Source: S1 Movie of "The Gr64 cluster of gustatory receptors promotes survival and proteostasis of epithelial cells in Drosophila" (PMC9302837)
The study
The authors ask whether the Gr64 gustatory receptors, a cluster of six taste receptor genes, have a role in Drosophila larval epithelial cells that carry only one working copy of a ribosomal protein gene (RpS3+/-), a condition known to cause proteotoxic stress.

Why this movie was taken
To look at calcium signalling when Gr64 is knocked down in part of the tissue. A dissected RpS3+/- wing disc from a third-instar larva is filmed live in Schneider's medium. The calcium sensor GCaMP3 (sqh-GCaMP3, brighter when calcium rises) is expressed throughout. Gr64f-RNAi is expressed with engrailed-Gal4 in the posterior compartment only; the anterior compartment is the internal control. Left panel: GCaMP in green with a red channel; right panel: apparently the GCaMP channel alone in grey. The red is not explained in the caption; it is stronger on the right side, probably the posterior compartment (the paper's figures put anterior on the left). 20x objective, 3 slices over 6 µm, one stack every 10 s for 10 min. No scale bar or clock.

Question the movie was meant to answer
Does calcium activity differ between the compartment with Gr64f-RNAi and the control compartment, and if so how?

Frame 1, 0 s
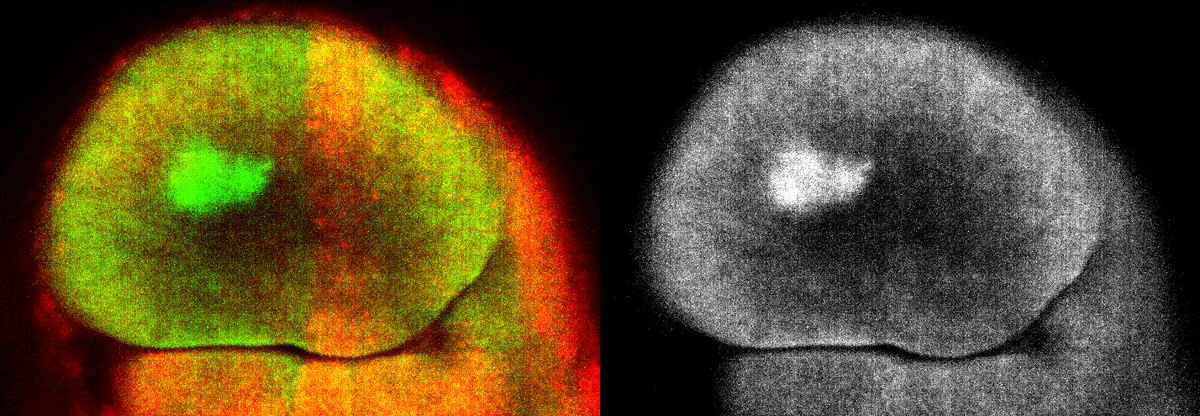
The tissue is the wing pouch, a folded, single-layered epithelium that will form the wing blade, with a deep fold separating it from neighbouring disc tissue. In other work, wing disc cells release calcium from the endoplasmic reticulum through IP3 receptors, and gap junctions pass the signal on, so neighbours can flash together or carry a wave. Here every cell has one working RpS3 copy, which unbalances ribosome production and burdens protein quality control. The experiment asks whether Gr64 taste receptors, probably acting as cation channels or upstream of calcium release, shape calcium activity in these stressed cells. Gr64f is knocked down only behind the straight anterior–posterior border, which the stronger second marker probably outlines, so both halves share one genotype background and one medium.

At this moment a group of contiguous anterior cells in the central pouch has high calcium: GCaMP is far above its surroundings across a patch too broad for one cell, tapering toward the compartment border and ending just short of it. The posterior pouch shows only resting signal. Resting GCaMP is dimmer centrally than at the rim in both halves, probably reflecting tissue curvature and focal depth. One snapshot cannot show whether the patch is spreading or fading, or whether the posterior cells are truly silent.

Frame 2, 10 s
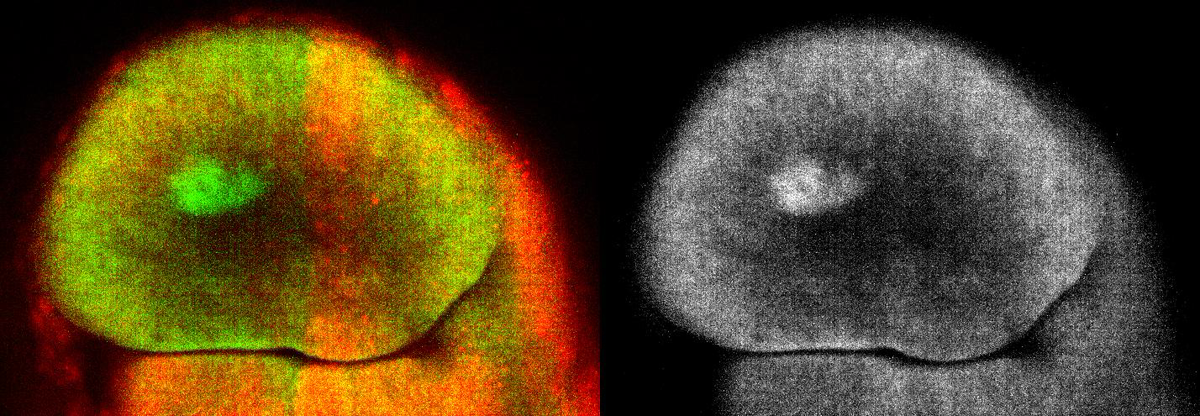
The anterior cells are now bringing their calcium back down, so the patch was a transient already at or past its peak when filming began. GCaMP falls over most of the group within 10 s and no newly bright cells appear around it, which argues against a wave that is still expanding. GCaMP3 releases calcium in about a second or less, so this decline should mostly follow cytosolic calcium itself, probably as SERCA pumps it back into the endoplasmic reticulum and plasma-membrane pumps and exchangers export it.

Recovery is uneven and has a direction. Cells on the edge away from the pouch–hinge fold keep only about a quarter of their rise, and those nearest the compartment border about a third. The centre keeps roughly 80%, and the edge facing the fold slightly more. Cells that clear first may have fired first, so the signal could have crossed the patch toward the fold. Faster pumping on one side would look similar, and the rise was not filmed.

Posterior Gr64f-RNAi cells remain at resting signal, though 10 s is too short to call them silent.

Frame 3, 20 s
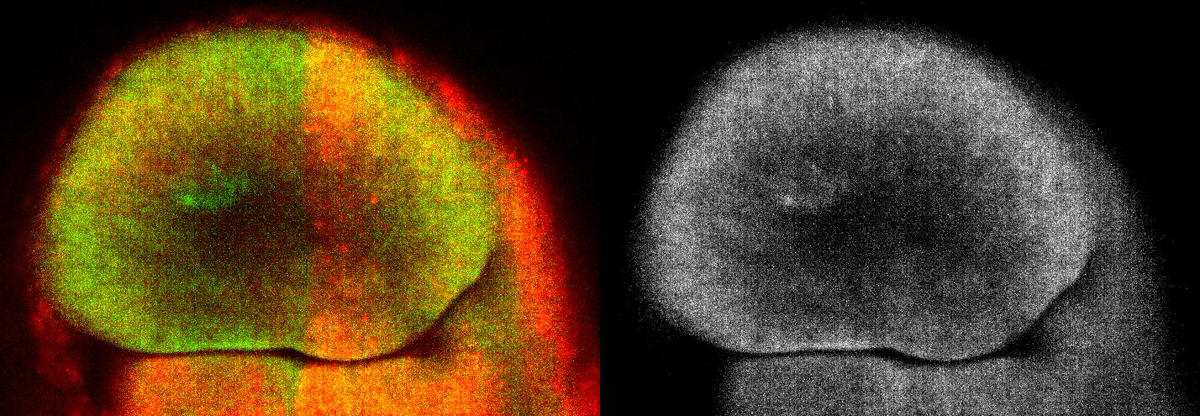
The anterior cells have almost finished clearing their calcium: the area with clearly raised GCaMP is now about a twentieth of what it was at the start, leaving a weak, broken arc. The transient has therefore lasted at least 20 s, counting only the filmed part. That fits store release followed by pumping, as in wing disc waves that need the IP3 receptor and SERCA (PMC4980486), but sustained entry could last as long and GCaMP cannot show the source.

Recovery keeps the direction it had at 10 s. Cells on the edge away from the fold are fully at rest and the centre is nearly so, while the fold-facing edge still holds about 30% of its rise, with one small group brightest. The signal may therefore have swept across the patch toward the fold, reaching those cells last. Slower clearance on that side would look the same.

No cells outside the patch have been recruited so far, so the event stayed local. Posterior Gr64f-RNAi cells remain at rest, but one anterior event is not yet a compartment difference.

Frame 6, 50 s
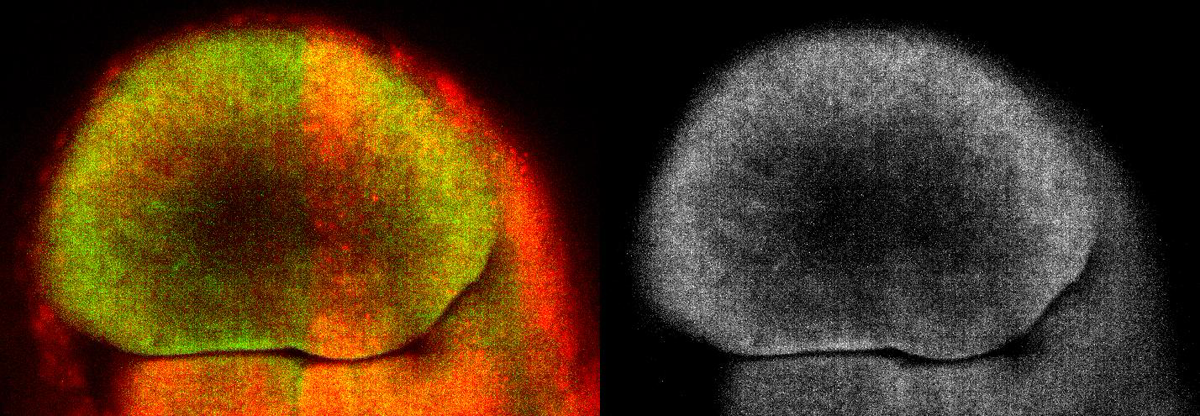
The anterior cells fire again on a smaller scale before falling quiet. Along the fold-facing edge of the old patch, where signal had lingered longest, a narrow diagonal strip of contiguous cells raises GCaMP at 30 s, holds it at 40 s and is almost at rest by 50 s. A second small group, farther from the compartment border, lights up at 40 s and is dimmer by 50 s, when a faint short streak also appears in the anterior pouch nearer the fold.

The strip suggests that cells at the edge had not emptied their stores and released again, or were only now reached by the signal. IP3 or calcium passed through gap junctions could link it to the second group, but the gap between them also fits independent firing, and 10 s sampling could miss a link. The strip stays high for 10 to 20 s, so recovery need not be much faster here than in the broad patch; mainly fewer cells take part.

Posterior Gr64f-RNAi cells show no flash in these 50 s, consistent with reduced activity but still a short record.

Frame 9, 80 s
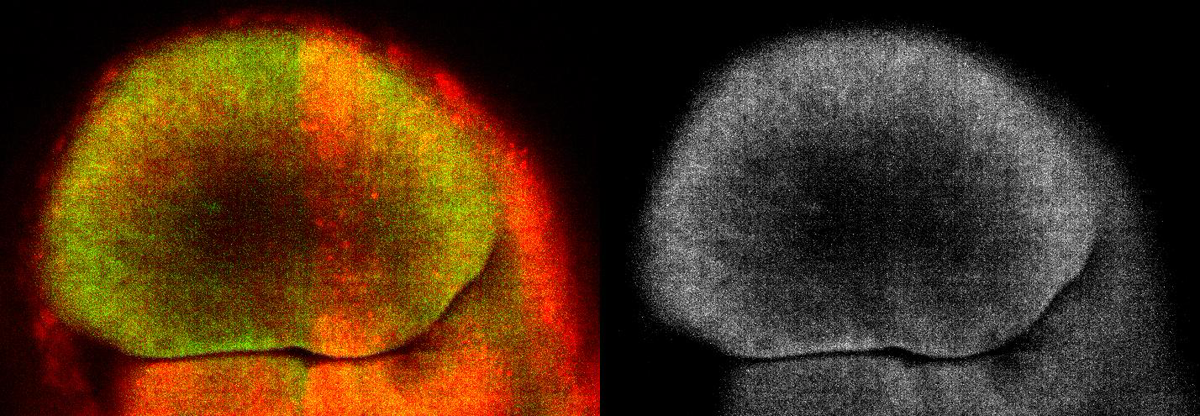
Calcium activity has shrunk from a multicellular patch to brief flashes in one or a few cells, and one of these is posterior. At 60 s a roughly cell-sized spot of raised GCaMP appears in the Gr64f-RNAi compartment, a short way behind the border, and it is gone by 70 s. Posterior cells are therefore not silent: they can still raise cytosolic calcium, perhaps because knockdown is incomplete or because Gr64f is not essential for every release.

Anterior cells remain more active. A small spot fires at 60 s, falls to rest by 70 s and glows weakly again at the same place at 80 s, suggesting repeated release. At 70 s a brighter, elongated group fires farther from the border, close to the second group seen at 40 s, and clears within 10 s.

None of these flashes recruits a broad patch, so release probably stays below what is needed to propagate through gap junctions. The anterior bias persists, but the counts are small.

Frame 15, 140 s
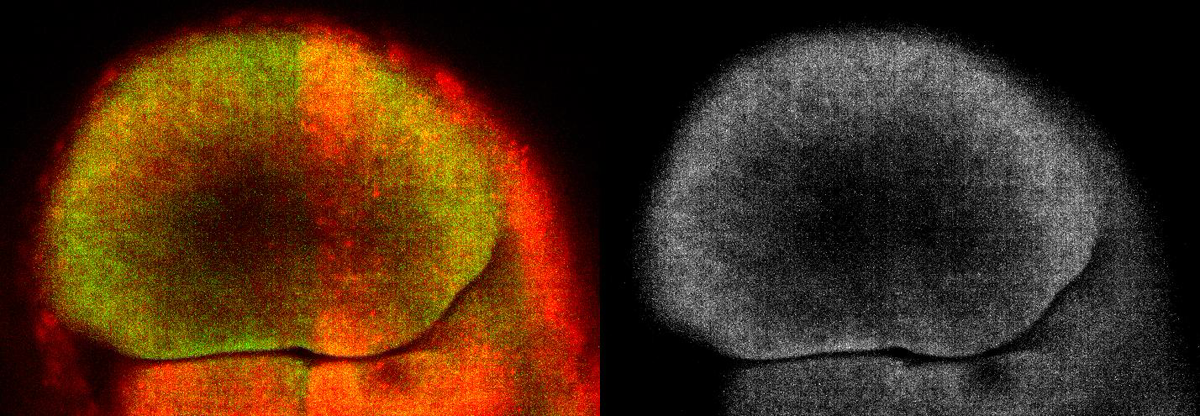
A small cluster of anterior cells keeps releasing calcium from almost the same place, so most of the activity is now focal and repetitive rather than propagating. As the weak spot seen at 80 s lingers, an elongated group just anterior to it lights up at 90 s and is nearly at rest by 100 s. A group spanning this area then rises at 110 s, stays high to 130 s and leaves only a trace at 140 s. Repeated firing fits IP3 receptors that recover as stores refill, with gap junctions recruiting only the nearest neighbours; neighbours firing in turn would look similar at 10 s sampling.

Single cells elsewhere fire once. A slender, curved anterior cell near the rim flashes at 100 s, and a small, faint spot near the posterior rim at 110 s is probably a brief release in Gr64f-RNAi cells. The anterior bias is in size and repetition, and one cluster supplies most of it, so a local hotspot could contribute as well as Gr64f loss.

Since the start, resting GCaMP has fallen by about a quarter to a third at the rim of both compartments while the second marker is steady. Bleaching or settling calcium could cause that; because it affects both halves, it does not explain their difference.

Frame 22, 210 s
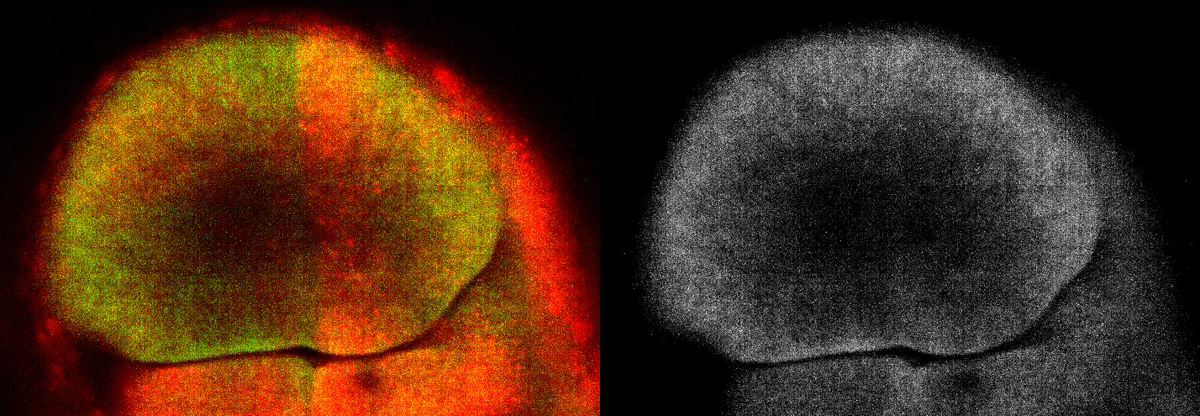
The earlier anterior hotspot goes quiet and calcium release turns up elsewhere in the anterior pouch, so the anterior bias no longer rests on one cluster. At 150 s one or a few cells at the anterior rim flash strongly. By 160 s only their outer end still holds weak signal. At 180 s a second narrow group, between the rim and the centre, is high and then back to rest by 190 s. Both are slender and roughly radial, probably because the curved pouch exposes these tall columnar cells lengthwise, so calcium fills much of a cell without recruiting a broad patch. Their separation suggests independent local releases rather than a travelling wave.

Posterior Gr64f-RNAi pouch cells show no clear flash. One tiny spot brightens across the fold on the posterior side at 180 s and is gone by 190 s, possibly a brief release there. By 210 s both halves of the pouch are near rest, so anterior activity is intermittent too.

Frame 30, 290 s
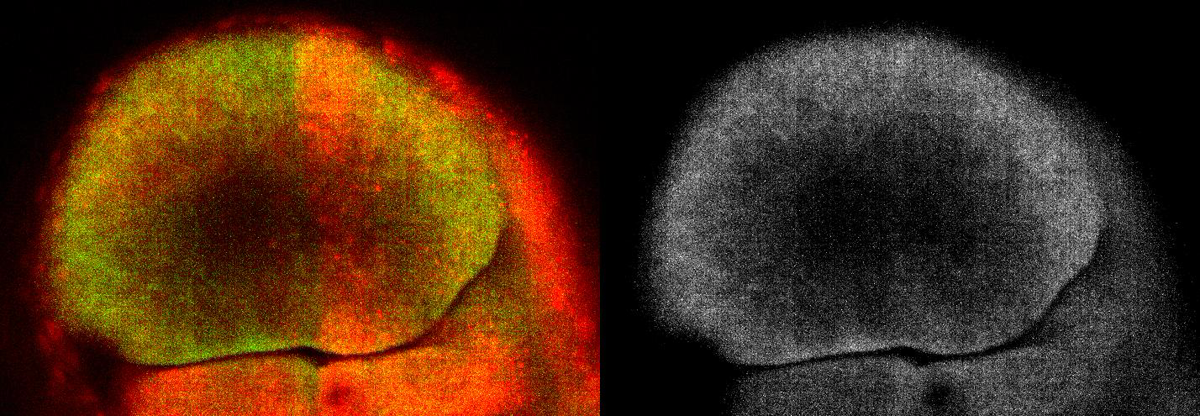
Calcium signalling in the pouch is reduced to small, separate releases, now in both compartments. No multicellular patch or wave appears over these 80 s, and the anterior hotspot stays quiet. In the posterior Gr64f-RNAi pouch a small flash at the rim at 230 s and another beside the fold at 260 s each last a single frame. In the anterior pouch a faint streak lingers from 230 to 250 s, a roughly cell-sized release near the rim at 260 s is the strongest of the interval, and two weaker spots appear at 270 s. All are well apart and at rest by 280 s, so each release probably stayed within one or a few cells and below what gap junctions need to pass it on.

Resting GCaMP changes by only a few per cent in both compartments, so sensor loss is unlikely to explain the lack of large events. Stores may be refilling, or IP3 production may have dropped below what triggers wider release; GCaMP cannot separate these.

With the control cells confined to small flashes, the compartments look much more alike here. Knockdown cells clearly keep a working release pathway, and the anterior bias rests mainly on the earlier bursts.

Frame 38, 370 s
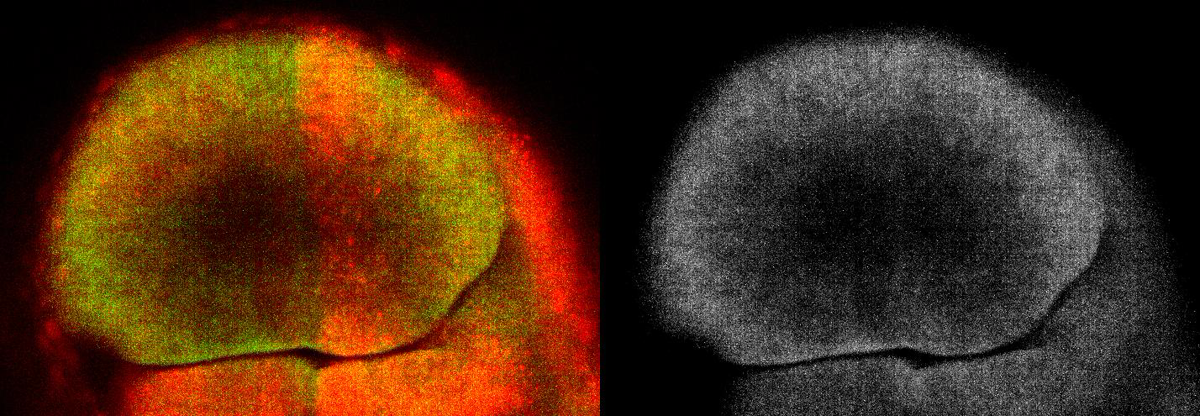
The pouch stays close to resting calcium for most of this interval, then a few separate cells release calcium on both sides of the border. At 360 s one small spot of raised GCaMP appears in the anterior pouch toward the rim, and two appear in the posterior Gr64f-RNAi compartment, well apart from each other. All three are at rest at 350 s. By 370 s the anterior spot and one posterior spot are back at rest, but the other posterior cell still holds most of its signal, so a knockdown cell can sustain a release for at least 10 s. None recruits a surrounding patch, so each release probably stays within one or a few cells, below what is needed to spread through gap junctions. Their wide separation suggests independent firing, though a shared stimulus is possible.

These flashes support the view that knockdown cells retain a working release pathway, or that knockdown is incomplete. For small single-cell flashes the anterior bias now looks weaker, in duration as well as number. What remains confined to anterior cells is the larger multicellular activity, so Gr64f may matter more for size or spread than for initiation, but the counts are very small.

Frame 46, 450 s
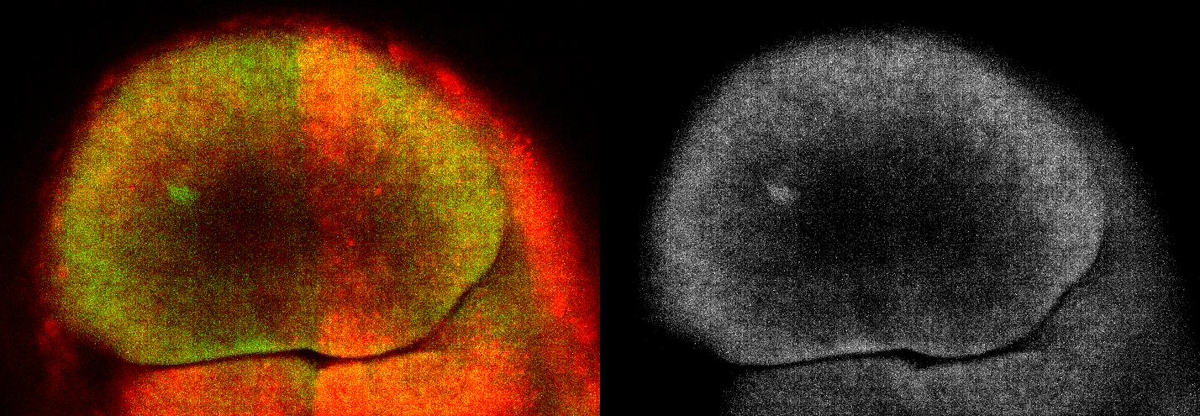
A small anterior group resumes large, repetitive calcium release, while posterior cells produce one sizeable flash of their own. Activity restarts with a faint anterior streak that builds from 380 to 390 s and is gone by 400 s. At 410 s a few anterior cells farther from the fold raise GCaMP sharply. By 420 s the active area is about 1.7 times larger, so immediate neighbours have probably joined through gap junctions. These cells are almost at rest by 440 s, then fire again at the same place at 450 s, at a little over half their first rise. Refiring within about 30 s fits IP3 receptors recovering before stores fully refill, though a 10 s sample may miss the second peak.

In the posterior Gr64f-RNAi pouch a slender, radial cell or small group begins to fire at 430 s, brightens by 440 s and is at rest by 450 s. It matches the narrow anterior flashes of 150–180 s in size and shape and lasts longer than one frame, so knockdown cells can produce that kind of release too. What still looks anterior-biased is recruitment of neighbours and repetition, on few events. Renewed firing also weakens the idea that the dissected disc is steadily running down.

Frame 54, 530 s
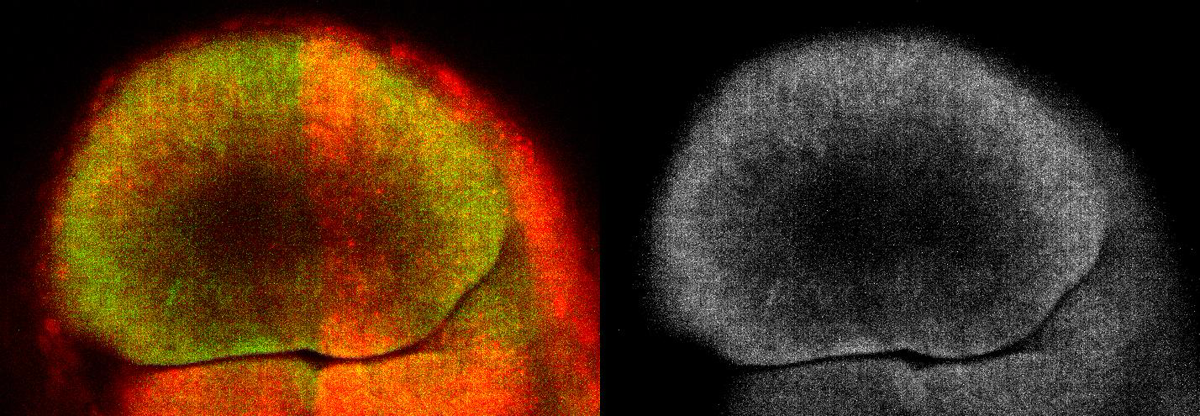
The anterior cells keep producing the larger calcium releases, now from a second site, while the posterior side answers with one small flash. The group that refired at 450 s still holds weaker signal at 460 s and is at rest by 480 s. At 470 s a narrow cell or small group in the posterior Gr64f-RNAi pouch, toward the fold, raises GCaMP and is back at rest by 480 s.

At 490 s a group of contiguous cells at the anterior edge goes from rest to strongly raised GCaMP within 10 s. By 500 s the active area is smaller and dimmer, and by 510 s it is at rest. This fast rise and slower decay fit sudden store release followed by pumping, though channel entry could contribute. No wave enters the pouch, so any gap-junction spread stayed local. Edge cells might be disc-margin or peripodial cells rather than pouch cells.

Two faint anterior rises follow: one at 520–530 s at about the site of the narrow flash of 180 s, probably the same cells releasing again, and a slender radial streak toward the fold at 530 s.

Knockdown cells are therefore not silent here. The difference lies in size: their flash stays narrow, while anterior cells again fire as a broad group, although that adds only one large event.

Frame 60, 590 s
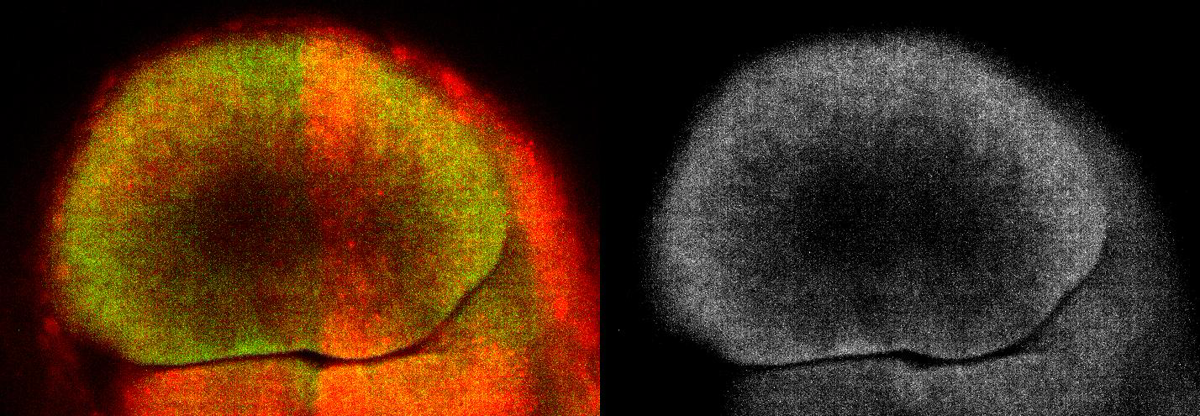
The pouch ends the recording near resting calcium, interrupted by one strong release confined to about one anterior cell. The anterior streak of 530 s toward the fold is gone by 540 s. In that frame a faint spot appears just behind the compartment border, probably a brief release in a Gr64f-RNAi cell. At 560 s a cell near the anterior rim, a short way from the border, goes from rest to strongly raised GCaMP, leaves a trace at 570 s and is at rest by 580 s. None of its neighbours lights up, so even a strong release need not spread; gap-junction transfer or neighbour excitability is probably limiting. In the last frame GCaMP rises faintly at the anterior site that fired repeatedly from 410 to 460 s, so that site may be starting again.

Over ten minutes posterior cells fired about nine small flashes, most within one 10 s sample. Anterior cells fired about 24 and alone produced broad groups and clearly repeated firing at one site. This supports Gr64f promoting the size and frequency of calcium release in RpS3+/- cells, without being strictly required for every release. One disc cannot exclude a natural compartment difference or RNAi off-target effects; discs without the knockdown would test the former.

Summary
The wing pouch is an epithelium whose RpS3+/- cells carry a ribosomal protein imbalance. Its cells raise cytosolic calcium in intermittent transients, probably by store release with limited gap-junction spread, as IP3 receptor, SERCA and Inx2 support wing disc waves in other work (PMC4980486); GCaMP here cannot identify the source. At 0 s a broad group of anterior cells already has high calcium. It mostly recovers by 20 s, clearing from the edge away from the pouch–hinge fold toward the edge facing it. Cells at that last edge fire again at 30–40 s, and one anterior site fires repeatedly from 60 to about 130 s.

Activity then shifts to scattered anterior cells (150 and 180 s) and, from 210 to 400 s, to small separate flashes on both sides. Larger anterior groups return at 410–420, 450–460 and 490–500 s, and about one cell fires strongly at 560 s. Posterior Gr64f-RNAi cells flash at 60, 230, 260, 360 (two sites), 430–440 and 470 s, with fainter spots at 110 and 540 s. Resting GCaMP falls by about a quarter to a third at the rim of both halves in the first two minutes and then is nearly steady, from bleaching or settling calcium.

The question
Yes for this disc: calcium activity differs in degree. From 20 s on, about 24 anterior and 9 posterior events can be told apart, roughly twice as many per unit of pouch area. Size differs more: only control cells fire as broad groups (0–10, 110–130, 410–460 and 490–500 s) or clearly repeat at one site, while posterior flashes stay within one or a few cells. Duration separates them less, since posterior releases at 360–370 and 430–440 s outlast one frame. For small flashes between 210 and 400 s the two halves look similar. Activity is therefore reduced, not abolished; residual Gr64f or another pathway could explain what remains.

This supports Gr64f promoting calcium signalling. However, a few anterior sites supply most of the excess, and there is one disc. A natural difference is possible: in other work, anterior cells beside the border are more depolarized than posterior ones (PMC8024891). Off-target RNAi effects and a direct link to proteotoxic stress remain untested.

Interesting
1. The first patch stops about three cell-sized spots short of the compartment border (0 s). Knockdown cells may be less excitable or coupling weaker, but the patch never visibly reaches the border, so stopping by chance is equally possible. In other discs waves can cover most of the pouch (PMC5317010). Confidence is low. Uncaging IP3 beside the border, with and without knockdown, would separate these.

2. One anterior site fires repeatedly (60–130 s), and another refires after about 30 s (410–460 s) and rises faintly again at 590 s. Such sites resemble the proposed "initiator cells" with high phospholipase C activity (PMC8601605), perhaps made by uneven stress. I am fairly sure of the repetition, unsure of the cause. Faster imaging with a proteotoxic-stress reporter, plus IP3-receptor knockdown, would test it.

3. Most releases stay within one or a few cells, even a strong one (560 s). In other work, discs with impaired Inx2 show such sparkles instead of waves (PMC4980486), so coupling may be weak here; low agonist in the medium is an alternative. The broadest event came at the start and may be a response to dissection or illumination. Confidence is moderate for the lack of spread, low for the cause. Measuring dye coupling, adding fly extract, and varying the delay before imaging would test these.

